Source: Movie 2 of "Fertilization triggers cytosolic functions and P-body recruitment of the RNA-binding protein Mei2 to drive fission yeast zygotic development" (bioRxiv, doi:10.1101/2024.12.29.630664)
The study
The authors use live imaging and genetics in Schizosaccharomyces pombe to ask where in the cell Mei2 and its regulators act as two haploid gametes (P and M) mate, fuse into a zygote and form spores. Mei2 is kept inactive by the kinase Pat1; the zygote-specific protein Mei3 inhibits Pat1.

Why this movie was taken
It is part of the basic description of Mei2 localization. Cells mate on nitrogen-free medium at about 25 °C. Rows: A, wild type; B, fus1Δ (lacks a formin; partners pair but cannot fuse); C, mei3Δ. Columns: brightfield; NLS-mTagBFP2 (blue, nuclei); endogenous Mei2-sfGFP (green); and magenta. In A and C magenta is cytosolic mCherry made in P-cells, whose spread into the partner reports fusion. In B it is the myosin Myo52, marking polarity patches (labelled mCherry in the frames, tdTomato in the legend). Authors' arrowheads may appear. Each row has its own hr:min clock; the last frame reads 10:20 (A), 21:30 (B) and 17:10 (C). Scale bars 2 µm.

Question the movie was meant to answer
Where is Mei2 within the cell over the course of mating, and does this depend on cell fusion or on Mei3?

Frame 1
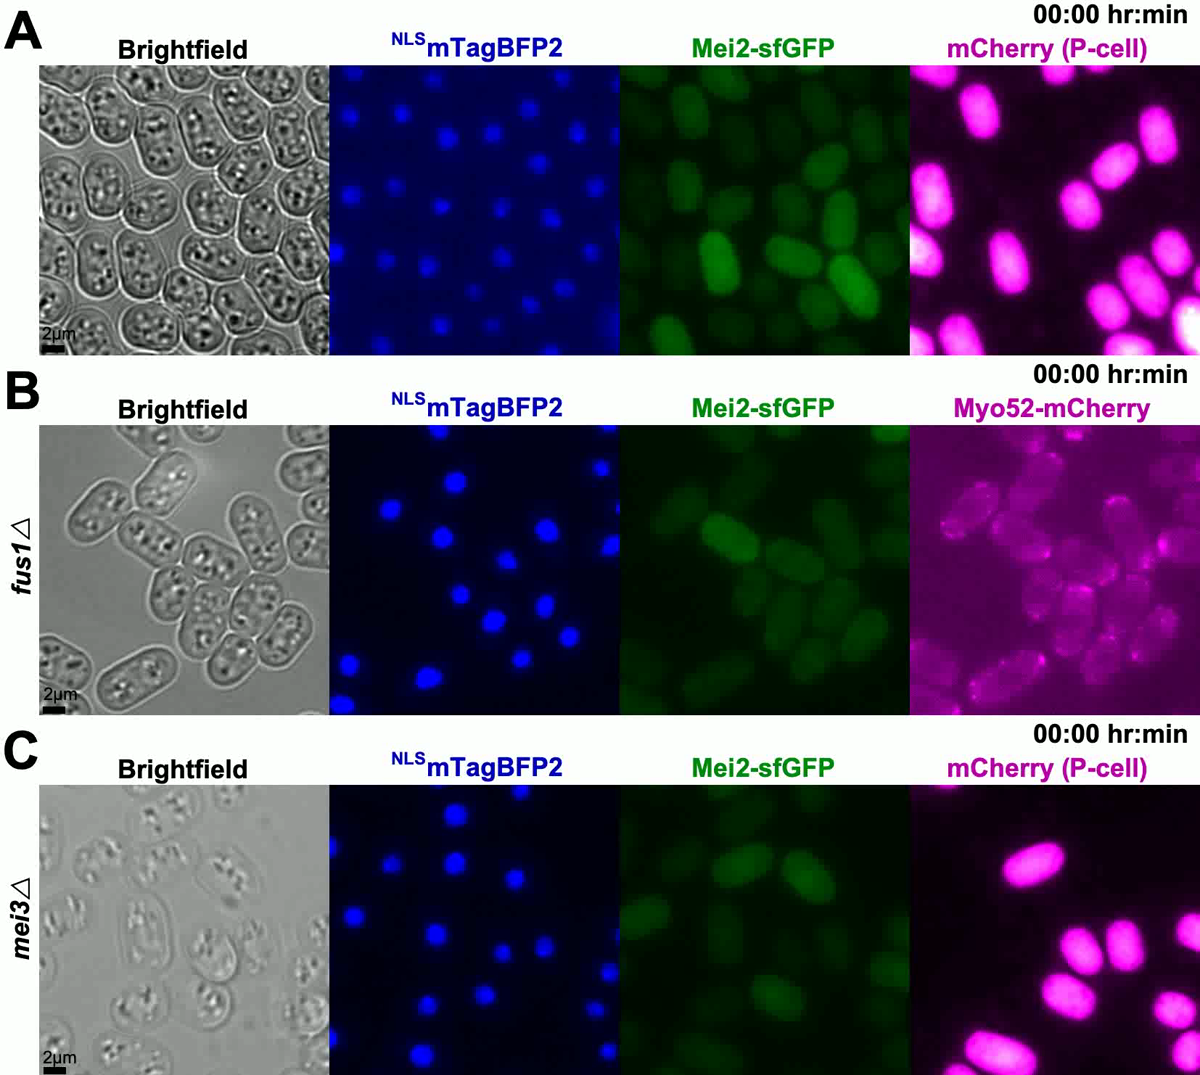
Nitrogen starvation pushes these haploid fission yeast out of the division cycle and toward mating. From other work, P and M gametes exchange pheromones, polarize toward each other, dissolve the walls between them and fuse. Mei3, made only in the zygote, then inhibits Pat1, freeing Mei2 to drive meiosis and block re-mating. In growing cells, Mmi1 eliminates meiotic transcripts; when cells turn to meiosis, Mei2 counters Mmi1 (PMC5614563), in part through a nuclear dot that it forms with meiRNA at the RNA's own locus (PMC4077057). The three rows ask which step relocates Mei2: pairing, which fus1Δ cells still manage, fusion itself, or Mei3 action after fusion.

All three strains are now unfused gametes. The cells are short, each with one compact nucleus, and in wild type and mei3Δ the P-cell mCherry stays confined to individual cells. Mei2 is already present, spread diffusely with no obvious nuclear enrichment or dot. Its level varies severalfold between neighbours, and both P- and M-cells are among the brighter ones, so mating type alone does not set it; probably cells differ in how far their starvation and pheromone response has advanced. In fus1Δ, Myo52 sits in small patches, mostly at cell ends, marking sites of polarized secretion rather than one settled focus shared by partners.

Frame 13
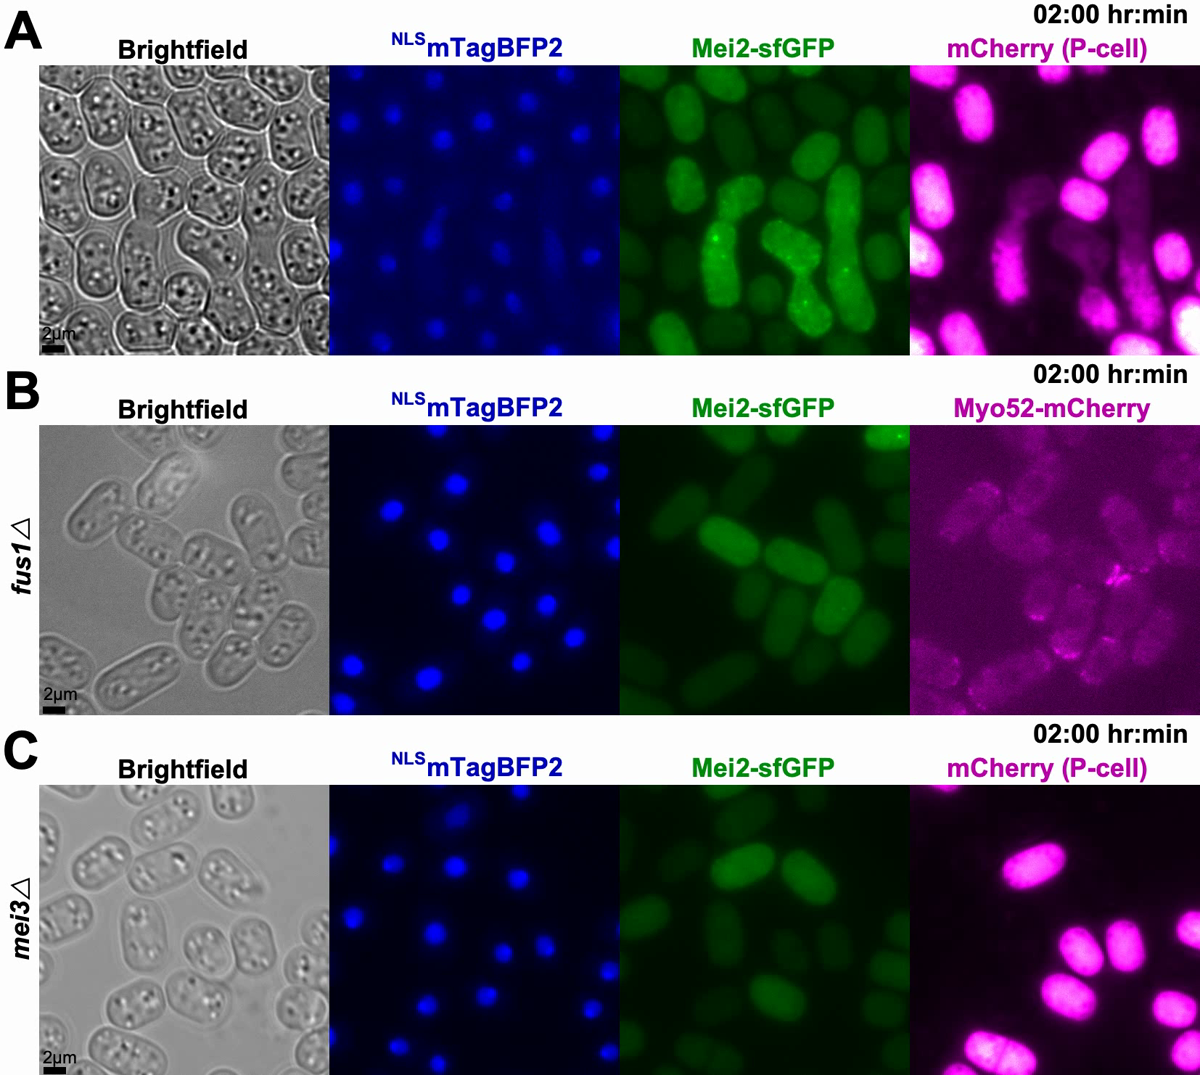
Wild-type gametes pair and fuse, and Mei2 begins to relocate before their cytoplasms mix. The arrowed P-cell has a Mei2 dot by about 00:40-01:00 while its mCherry is still confined. A neighbouring M-cell likewise gains a dot before mCherry reaches it. This early dot, probably nuclear, therefore cannot need zygote-made Mei3; pheromone signalling in paired gametes may trigger it. mCherry enters one partner by 01:10, a second by 01:30 and a third by 01:40, so three zygotes now exist. Nuclear fusion follows quickly: in the first zygote the two nuclei move to the neck and touch by 01:40, then become one faint, drawn-out NLS streak by 01:50, and the second zygote's nuclei are joining at 02:00. Mei2 becomes brighter and gathers into many extra small puncta around fusion, perhaps cytoplasmic RNA-protein granules.

In fus1Δ, two neighbours now concentrate Myo52 at their contact, and Mei2 rises in both but stays largely diffuse. A bright cell at the field edge does show Mei2 puncta, hinting that fusion is dispensable.

The mei3Δ cells remain unfused with diffuse Mei2; one P-cell has two nuclei and a septum, so it is still completing a division before mating.

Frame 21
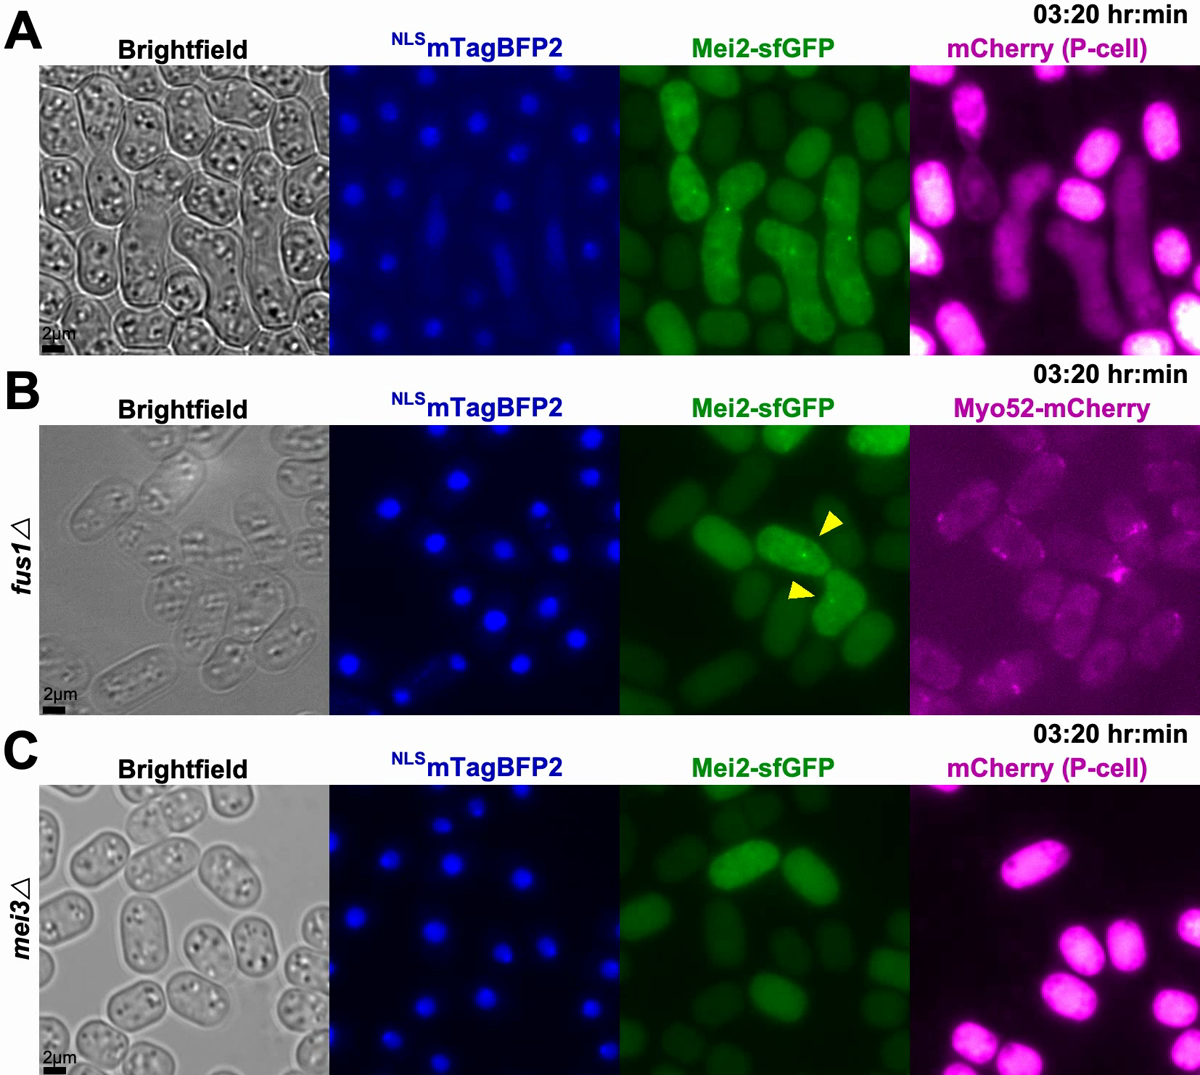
The wild-type zygotes have settled into a meiotic state in which Mei2 resolves into one dominant nuclear dot. Their paired nuclei have merged, the last by about 02:20, into a single long, faint NLS streak that contains the Mei2 dot, supporting the earlier nuclear assignment. By 03:20 mCherry is nearly even along the first three zygotes, so their cytoplasms have mixed within about two hours of fusion. The dot shifts along the cell between frames and the nuclei stay stretched, probably reflecting horsetail movement, the nuclear oscillation of meiotic prophase, in which the Mei2 dot is known to ride at a fixed place in the moving nucleus (PMC6789587). Cytoplasmic puncta are fainter than at fusion, but small ones remain. A fourth pair brightens for Mei2, with a dot in the recipient by 03:10, just before mCherry begins entering it at 03:20.

In fus1Δ, the two partners keep Myo52 concentrated at their contact and now each form Mei2 puncta, including the arrowed dots over separate nuclei. Dot formation therefore does not require fusion.

In mei3Δ, bright cells retain diffuse Mei2, but no pair has fused, so Mei3 dependence remains untested. Some dim cells in both mutants still divide.

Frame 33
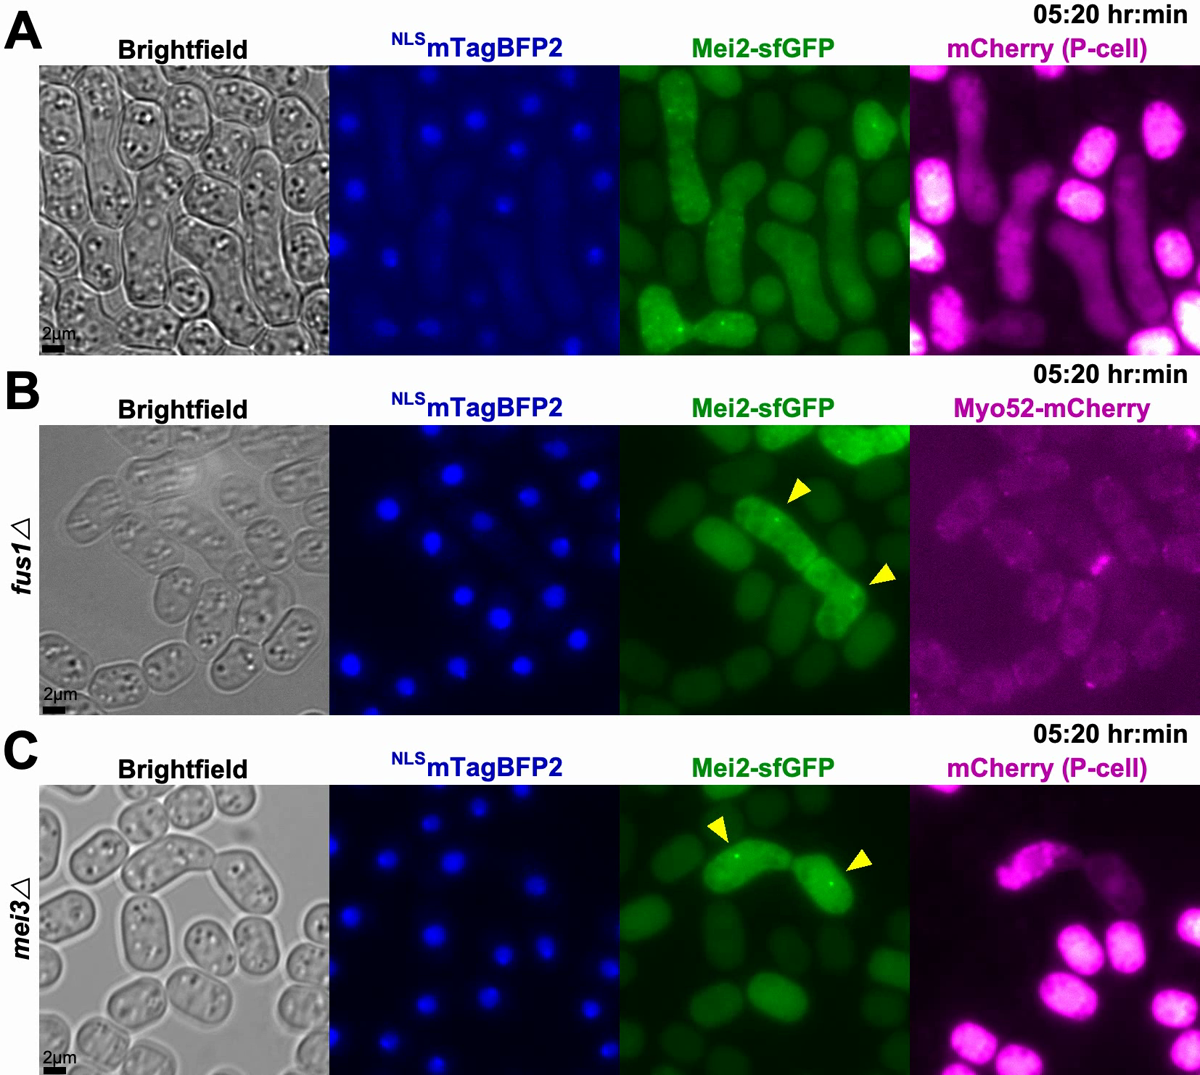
Dot formation now proves independent of Mei3 as well as of fusion. In the arrowed mei3Δ pair, the P-cell bends toward its partner, and both gametes gain a Mei2 dot, faint at 04:40 and clear by 05:00-05:10, while mCherry is still confined to the P-cell. mCherry enters the partner only around 05:20, when the dots are at their brightest over two separate nuclei. Because both sexes respond, pheromone signalling between engaged partners is the likely trigger. Whether Mei3 shapes what follows fusion is only now being tested.

The older wild-type zygotes leave prophase and start dividing. Their dots fade out between about 04:10 and 04:40 as the stretched nuclei round up. In the most advanced zygote the nucleus splits into two bodies by 04:40, meiosis I, and by 05:20 its NLS signal is spread as a haze through the cell; the other two are just splitting. The fourth zygote joins its nuclei by about 03:50-04:10 and holds one dominant dot. A fifth pair repeats this order, with paired dots by 04:50, then mCherry transfer at about 05:10 and extra puncta.

In fus1Δ, the partners elongate against a persistent Myo52 focus, with dots recurring over nuclei in separate cells.

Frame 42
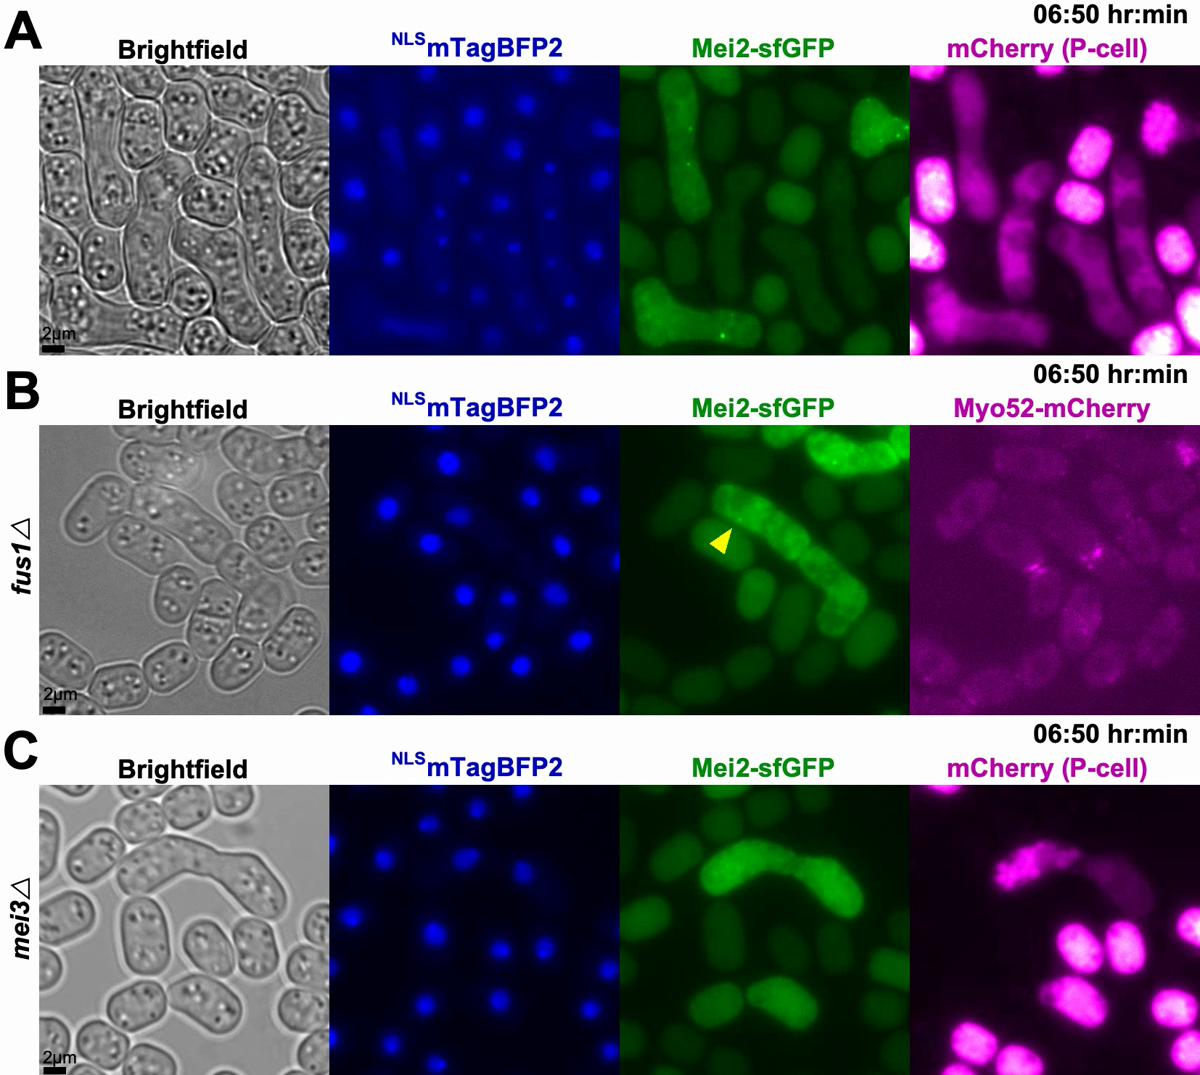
The three oldest wild-type zygotes finish meiosis and shed Mei2. After two bodies mark meiosis I, their NLS signal spreads into haze and then returns as several small, bright nuclei in a row, by 05:30-05:50 in the most advanced zygote and about 06:20 in the other two. In other work, nuclear and cytoplasmic proteins mix just like this in anaphase II without the envelope coming apart (PMC4735346). Mei2 roughly halves within half an hour as the small nuclei appear, with no dot left, and mCherry becomes banded as spores likely begin to form. The fourth and fifth zygotes lag in sequence, each with a shifting Mei2 dot. A sixth P-cell at the field edge gains a dot by 05:50 and its nucleus moves into its neck by 06:50, so it is probably fusing.

The mei3Δ zygote diverges at once. Both dots, brightest as mCherry crossed, are nearly gone ten minutes later at 05:30, whereas wild-type dots survive fusion. Its neck widens, but two separate nuclei remain, drawing closer. Mei2 stays bright and diffuse, with only faint arrowed dots at 06:20-06:30. Mei3 therefore seems dispensable for forming the dot but probably needed to keep it after fusion. Its mCherry remains clumped in the P half, perhaps trapped.

In fus1Δ, dots recur intermittently in the unfused pair, and Myo52 gathers where two further neighbours meet.

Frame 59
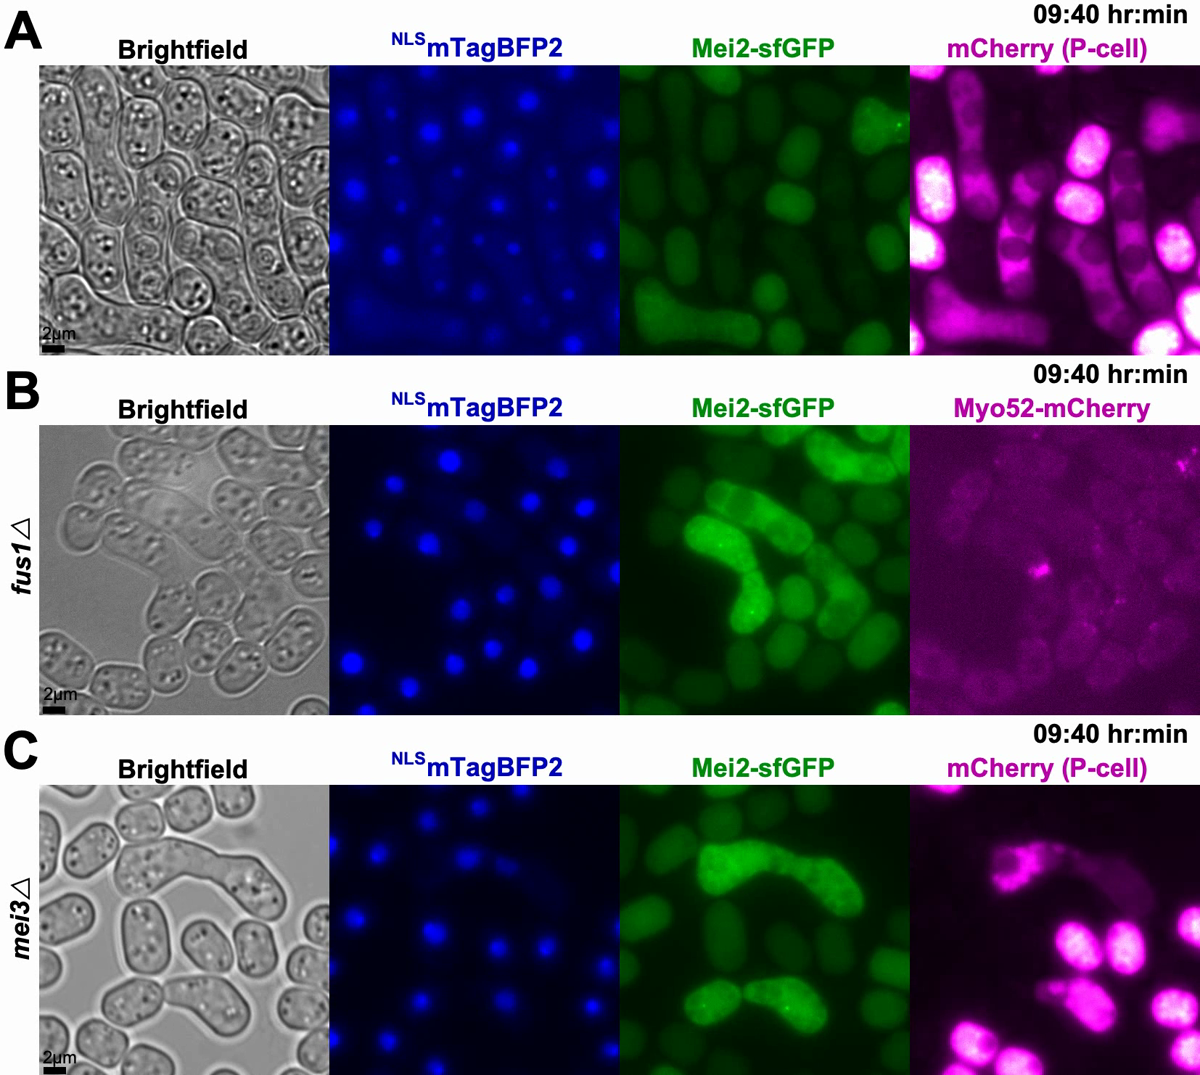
The wild-type zygotes complete the program in the same order as before. The three oldest now hold rounded spores, with mCherry left mostly in the cytoplasm between them. The fourth loses its Mei2 dot by about 07:30, divides its nucleus, and drops its diffuse Mei2 at 08:40-08:50, just as small nuclei appear in a row. The fifth keeps one dot until about 08:50; its nucleus rounds up and then splits into two bodies by 09:30, meiosis I, while Mei2 is still high. Dot loss thus precedes full Mei2 clearance, which waits for the second division. The sixth zygote, at the field edge, has a stretched nucleus with a dominant moving dot.

The mei3Δ zygote stays arrested: its two NLS bodies sit close together near the neck, Mei2 remains bright with no lasting dot after the faint arrowed one at 07:20, and no spores form. A second mei3Δ P-cell extends toward its partner and gains Mei2 dots while mCherry remains confined, with a fainter dot in the partner by 09:40, supporting pre-fusion, Mei3-independent assembly.

In fus1Δ, a second pair repeats the response: Myo52 tightens at the contact, both partners raise Mei2 and dots appear over their nuclei. At the older contact Myo52 weakens, and both cells fill with Mei2-free spaces, probably vacuoles.

